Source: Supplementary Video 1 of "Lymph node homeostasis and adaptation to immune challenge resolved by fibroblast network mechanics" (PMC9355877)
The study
The authors ask what sets the mechanical properties of mouse lymph nodes, at rest and after immunization. They focus on fibroblastic reticular cells (FRCs), which form a connected meshwork through the node and wrap bundles of extracellular matrix. They cut the meshwork with a laser in live slices and film what follows.

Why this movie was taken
It is the basic example of a cut in a resting, non-immunized node. The tissue is a live 200 µm slice kept at 37 °C, from a Pdgfra-mGFP-CreERT2 mouse, whose fibroblasts carry membrane-targeted EGFP (green). Matrix and lymphocytes are not labelled. A pulsed 760 nm laser is aimed at a connection between FRCs, away from cell bodies, in one z-plane. The yellow line, numbered 1, marks the cut site; the cut is made 1 s after imaging begins. Single panel, about 0.52 s per frame, about 25 s in total. Scale bar 10 µm.

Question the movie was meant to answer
What, if anything, happens to the position and shape of the network near and away from the cut, and how quickly?

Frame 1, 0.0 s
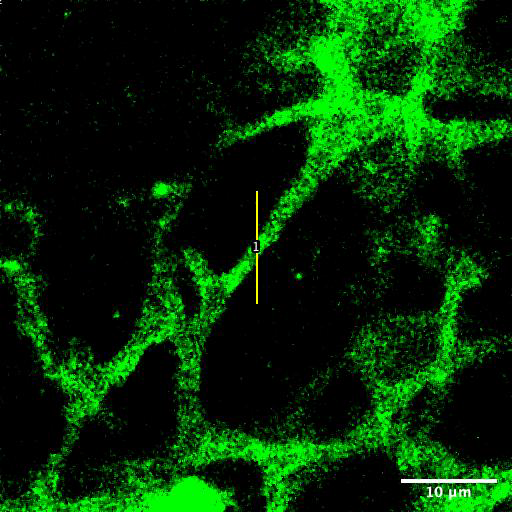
Fibroblastic reticular cells (FRCs) form the lymph node's continuous scaffold, joining one another through branching processes and wrapping bundles of extracellular matrix. Lymphocytes pack the spaces between the strands and crawl along them, so the dark gaps here, roughly 10-25 µm across, are probably full of unlabelled cells rather than empty. Membrane EGFP outlines the FRC surfaces only. The matrix core is invisible, and strands that seem to end, like the tapering process above the target, may simply leave this optical plane.

The network is still intact, before the cut. The targeted connection runs unbroken for about 15 µm from a broad, bright FRC junction down to a branch point, where it meets other strands that link into the surrounding mesh. It is nearly straight and only 2-3 µm wide, as expected of a strand under tension, but a stiff, unloaded strand could look the same.

The cut tests this. If actomyosin contraction in the FRCs, stretched matrix or pressure from packed lymphocytes preloads the strand, severing it should make the ends spring apart and shift the connected junctions within seconds. If it carries little load, a gap should open with little movement. Early recoil speed would reflect tension relative to drag from the surroundings.

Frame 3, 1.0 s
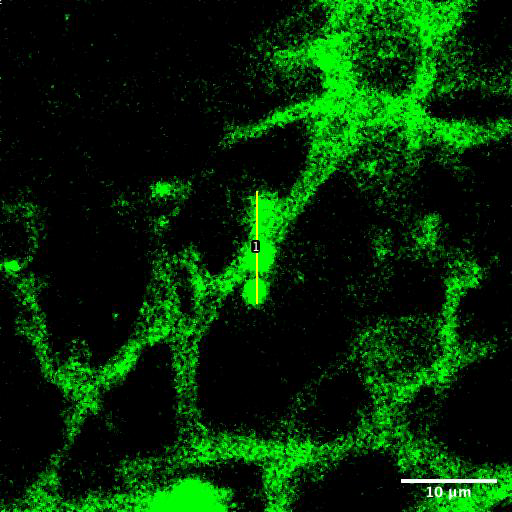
The laser has just hit the targeted connection, and alongside the local damage the network is already starting to give way. The strand was intact and stationary at 0.5 s. Saturated signal now runs along the cut line, including rounded spots about 3 µm wide in the neighbouring spaces, where there was no FRC membrane. FRCs cannot redistribute that much EGFP in half a second, so this is probably laser-induced emission, perhaps from plasma, microbubbles or burned material. Unlabelled lymphocytes along the line were probably hit too.

The glow hides the strand exactly where it should have parted, so a complete cut is not yet established. Yet the strand just above it is displaced by roughly half a micrometre, and the FRC branch point below has already moved about 0.4 µm away from the cut. Opposite movement on the two sides is what released tension should produce, though an expanding bubble could also push both ways. Junctions farther off move by less than about 0.25 µm, so no network-wide relaxation is evident yet. A persistent, widening separation would favour tension; a bubble's push should subside.

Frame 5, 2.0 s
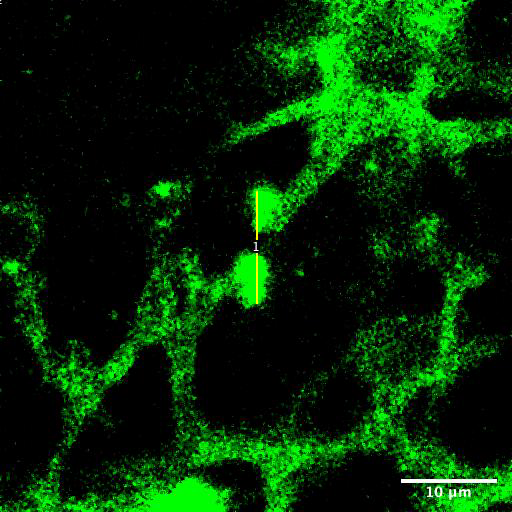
The severed FRC connection is springing apart, so this strand was very probably under tension before the cut. By 1.5 s a gap of about 2 µm separates two stumps, and by 2.0 s it is only about half a micrometre wider. The lower FRC branch point has now shifted almost 1 µm from its starting position, away from the cut, most of it by 1.5 s, and the strand running down from it follows by about 0.7 µm. The upper junction moves less, about 0.3 µm, and more distant FRCs shift by at most about 0.2 µm.

Fast opening, then slowing, suggests stored elastic tension released against drag from matrix and packed cells; half a second is probably too short for new contraction. Cutting strands of the reticular network in resting nodes in vivo likewise gives immediate recoil [PMC9355878]. The gap may also include vaporised material, but the branch point's displacement cannot be explained that way. A lingering bubble push is not fully excluded. Actomyosin and stretched matrix remain equally possible sources.

The bright material persists and the lower mass moves with its stump, so brief plasma emission now looks unlikely; burned residue or bubbles fit better.

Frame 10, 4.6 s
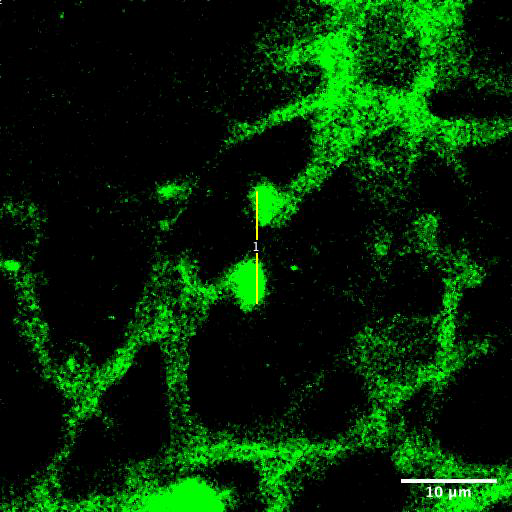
The cut FRC connection keeps retracting, but more slowly, and the release is now spreading into the wider network, as expected when tension relaxes through a viscous, crowded tissue. The bright residue on the two ends moves apart by about 1 µm over 2.6 s, with no sudden jump; some extra clearance comes from the lower mass shrinking slightly. Continued separation makes a transient bubble push much less likely.

The lower FRC branch point shifts roughly another 0.5 µm away from the cut, displacing much of the descending strand while its base barely moves. The upper, multiply anchored junction also withdraws by about 0.5 µm, so both ends of the lost link are being pulled outward by their remaining connections.

The response is not confined to the cut ends. FRCs about 19 µm beyond the cut on the upper side have moved roughly 0.4 µm outward in all. To the sides the motion runs the other way: the small bright node on one flank has come about 0.4 µm toward the cut, and strands on the other flank have begun to follow by 0.2-0.3 µm. Outward motion along the cut strand with inward motion across it is what releasing one line of tension in a connected mesh should give; simple drift would move everything the same way.

Over seconds, elastic recoil, slow matrix relaxation and continuing actomyosin contraction could all contribute; this movie cannot separate them.

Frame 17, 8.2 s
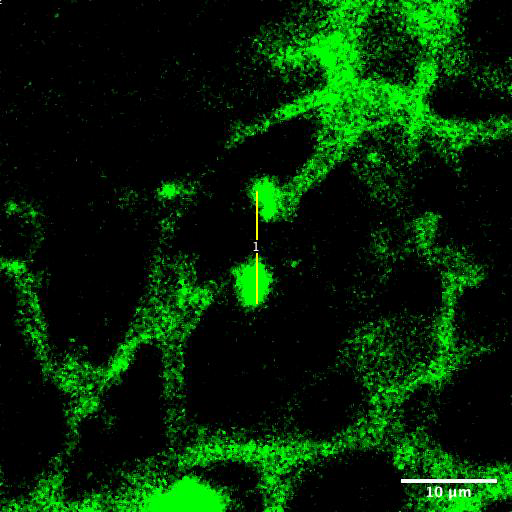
The cut FRC connection is still relaxing, but more slowly, and the surrounding network keeps adjusting with it. The upper stump draws back about another 0.5 µm over 3.6 s, of which roughly 0.3 µm is its whole junction moving outward. This fits the slow tail of a viscoelastic recoil.

The lower side now behaves differently. The FRC branch point creeps roughly 0.5 µm further from the cut, taking much of the descending strand with it, while from about 6 s the residue stops following and shifts about 0.4 µm the opposite way. The link between them becomes thin and faint by 7.7-8.2 s, so the residue is probably coming loose from the stump, though the link may partly be leaving the optical plane. The residue, which earlier moved with its stump, is therefore no longer a reliable marker there, and spacing between the masses underestimates retraction.

FRCs farther away move too: the small node beside the cut comes another 0.3 µm inward, and strands on the opposite flank, some 20 µm away, creep about 0.2 µm toward the cut. Displacement is therefore smaller and later at a distance, but it reaches beyond one mesh length.

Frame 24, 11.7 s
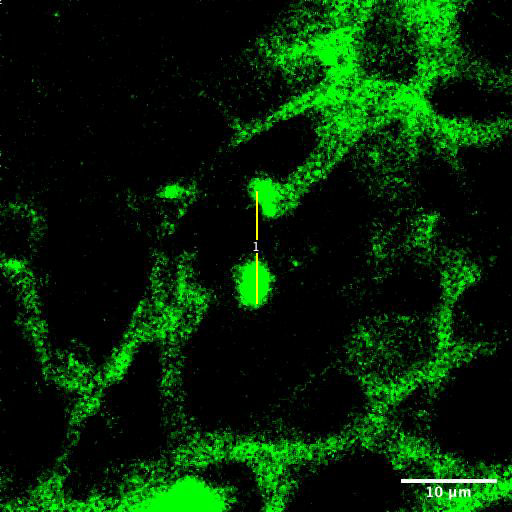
The recoil is slowing toward its end: the ends of the severed strand now creep by only a few tenths of a micrometre over 3.5 s. The upper stump and its junction draw back together by about 0.2-0.3 µm. Below, the FRC branch point as a whole hardly moves, although its cut side still retreats, and the descending strand shifts only slightly.

The clearest change is at the lower stump, where the faint link to the residue fades out early in the interval and stays absent, leaving about 2 µm of unlabelled space. The residue itself remains nearly still while the stump recedes, supporting detachment over simple stretching, although a thin tether could persist outside this plane.

The wider FRC network is still settling as well. The node beside the cut and the strands on the opposite flank each move another 0.1-0.2 µm toward the cut, bringing the flank strands to roughly 0.4-0.6 µm in all. The mesh has thus rearranged over tens of micrometres, with its connectivity intact and no collapse: surviving connections are probably taking up the load. There is no sign of the stumps rejoining.

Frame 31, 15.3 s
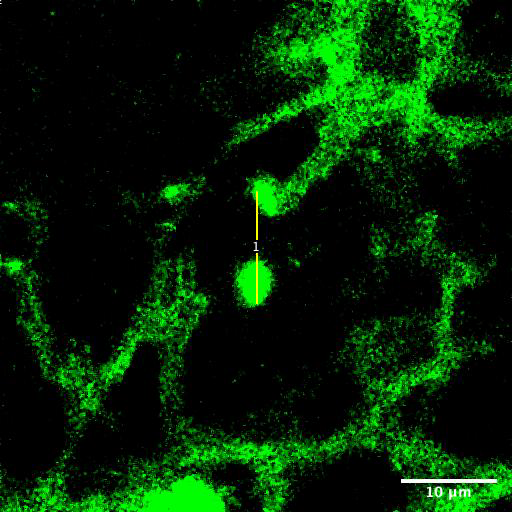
The cut FRC connection has essentially come to rest, and the surrounding network is finishing its slow adjustment. Over 3.6 s the upper stump and its junction draw back by only about 0.1-0.2 µm, and the FRC branch point across the gap holds its new position. The branch point made most of its move within the first few seconds after the cut, so the releasable tension in this strand has probably dissipated.

The stumps stay apart rather than springing back, so the remaining connections and matrix are probably near a new force balance. FRC actomyosin may still be pulling, but any such pull must now be resisted, because neither stump visibly shortens further. The detached residue stays put, perhaps held by packed lymphocytes.

Strands on the far flank still creep toward the cut by about 0.1 µm, later than the cut ends did, as expected if the change in load takes longer to spread through drag from matrix and cells. No collapse follows. No FRC process extends into the gap, and membrane regrowth would probably take much longer than this movie.

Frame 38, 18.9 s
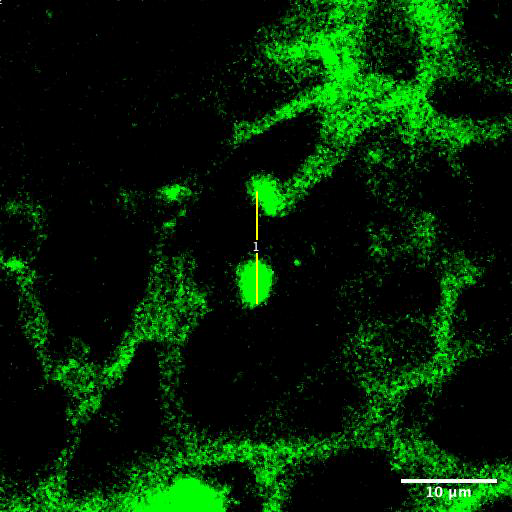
The severed FRC connection stays at its new resting position, and the wider network has now nearly stopped too. Over 3.6 s the upper stump, the residue and the FRC branch point across the gap move no more than frame-to-frame jitter, and more distant junctions by about 0.1 µm or less.

The cut ends have now been at rest for about 7 s and keep their displacement, as do the shifted junctions around them. On this timescale the network therefore behaves like a viscoelastic solid: it gives way over several seconds, then surviving connections, matrix and packed cells stop the motion. A mainly fluid-like network would probably keep creeping. The plateau also gives no sign of a delayed FRC contraction, though steady actomyosin tension balanced by these anchors would look just as still.

The upper stump keeps its membrane EGFP back to the junction, without visible blebbing or progressive loss beyond the general fading of the field, so that FRC has not grossly disintegrated; this does not prove it resealed. The residue's unchanged size makes burned material more likely than a bubble, which would probably have shrunk or dissolved.

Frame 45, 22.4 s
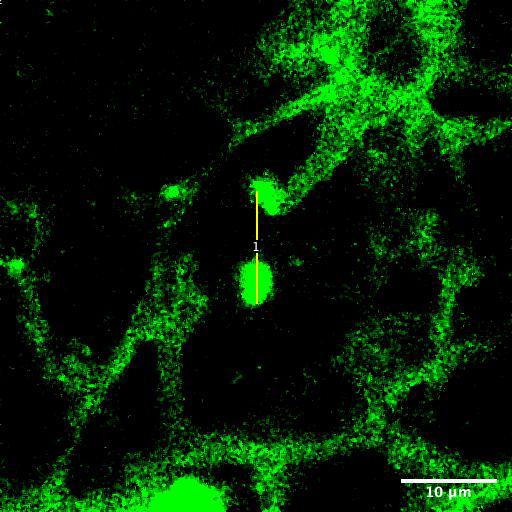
The FRC network is still at rest around the cut, which extends the pause at the cut ends to nearly 11 s. The upper stump, the detached residue and the FRC branch point below show no net movement beyond frame-to-frame jitter, and the shifted junctions farther away keep their new positions to within about 0.1 µm. If tension is still present, the remaining anchors are balancing it. Neither stump sends a visible process across the gap.

The tapering FRC process above the cut has a faint, thin continuation toward the small bright node above the lower branch point. It is only slightly brighter now, and a trace was already present before the cut, so this is neither new growth nor a response to it; single frames flicker too much to follow it closely. It supports the earlier idea that this process leaves the optical plane. If it is continuous, it would give the upper junction a route around the cut, and such parallel links could help explain why the mesh shifts but does not collapse when one connection is lost. Its load was not tested here.

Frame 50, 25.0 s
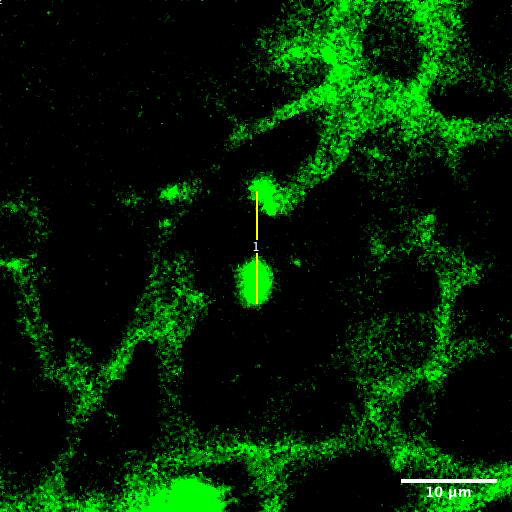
The FRC network ends the movie at rest: over the last 2.6 s the upper stump, residue, lower branch point and distant junctions show no net displacement beyond about 0.1 µm, and the gap stays open. The cut ends have now held for roughly 13 s, far longer than the few seconds in which most of the recoil occurred.

The movie therefore answers its question: the cut connection was under tension in this resting node, and its ends retracted quickly and then slowed. The release was also felt beyond the cut. FRCs along the line of the strand moved outward, by about 1.5-2 µm near the upper junction and 0.8-1 µm some 20 µm away, while strands on both flanks moved 0.5-1 µm inward. The mesh thus deformed as a connected whole, probably because surviving strands share the load while matrix and packed cells damp the motion. Whether actomyosin or stretched matrix held the tension would need a test such as blocking contractility or digesting matrix before cutting.

The thin continuation of the tapering FRC process is still faintly present, close to the noise, as expected of a strand at the edge of focus, so a parallel route around the cut remains only tentative.

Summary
Fibroblastic reticular cells (FRCs) link their processes into a scaffold around matrix bundles, and each junction's position reflects the balance of its connections. At 1.0 s laser damage appeared and the branch point below the cut had already moved about 0.4 µm. By 2.0 s the connection had parted by 2-2.5 µm, showing that it was under tension. The bright residues on the cut ends, 7.3 µm apart centre to centre at 1.5 s, reached 8.5 µm at 4.6 s and about 9.1 µm by 8.2 s, then stopped separating. This understates retraction, because the lower residue detached at about 6-9 s as its branch point withdrew. That branch point and much of its descending strand moved about 2 µm, while the strand's base moved little. Meanwhile the whole imaged network shifted slightly: outward along the line of the cut strand and inward across it. From about 12 s the cut ends rested; the far flank crept until about 15-19 s. No regrowth or collapse followed. Stored tension probably relaxed against viscous drag until surviving strands, matrix and packed cells balanced it.

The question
Yes, the network moves, near the cut and away from it. Near the cut, the ends separate, the lower branch point shifts about 2 µm and the near part of the upper junction about 1.5-2 µm. Farther away movement is smaller but real: 0.8-1 µm outward about 20 µm up the line of the strand, and about 0.5-0.75 µm inward at 20 µm on the far flank; the far left edge of the mesh barely moves. These opposite directions rule out simple drift as the whole cause. Motion is fastest in the first second after cutting. It then slows, with time constants of roughly 3 s at the descending strand, 6 s at the upper junction and 8-11 s on the far flank. Compare 0.0, 2.0 and 11.7 s, then 18.9 and 25.0 s for the plateau. The movie answers this clearly for one connection in one plane. It only partly addresses mechanism: it shows tension but gives neither its absolute size nor its source, actomyosin or stretched matrix.

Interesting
1. The mesh narrows across the cut as it lengthens along it: the small FRC node on one flank moves about 0.9 µm inward, and strands on the opposite flank 0.5-0.75 µm. One strand's tension may therefore help hold spaces open sideways, or the loss may reroute load through neighbours. Confidence is high for the motion, low to moderate for the cause. Fast z-stacks with labelled matrix, compared with uncut slices, would test this.

2. The narrow opening within the lower branch point, clear at 0.0 s, is no longer distinct by 11.7 s. Tension may hold small mesh openings apart, affecting lymphocyte space. Confidence is moderate that it narrows, but focus shift could contribute. Volumetric imaging with labelled lymphocytes, with and without myosin inhibition, would help.

3. The upper stump changes from nearly straight to bent at its tip, and the lower branch point moves sooner than the broader upper junction, although both end up shifted by 1.5-2 µm. The stump may be slack, and the junctions may differ in anchorage or drag. Confidence is high for the shapes and timing, low for the cause. Repeated cuts related to junction connectivity and labelled matrix would test whether anchorage predicts how fast a junction moves.

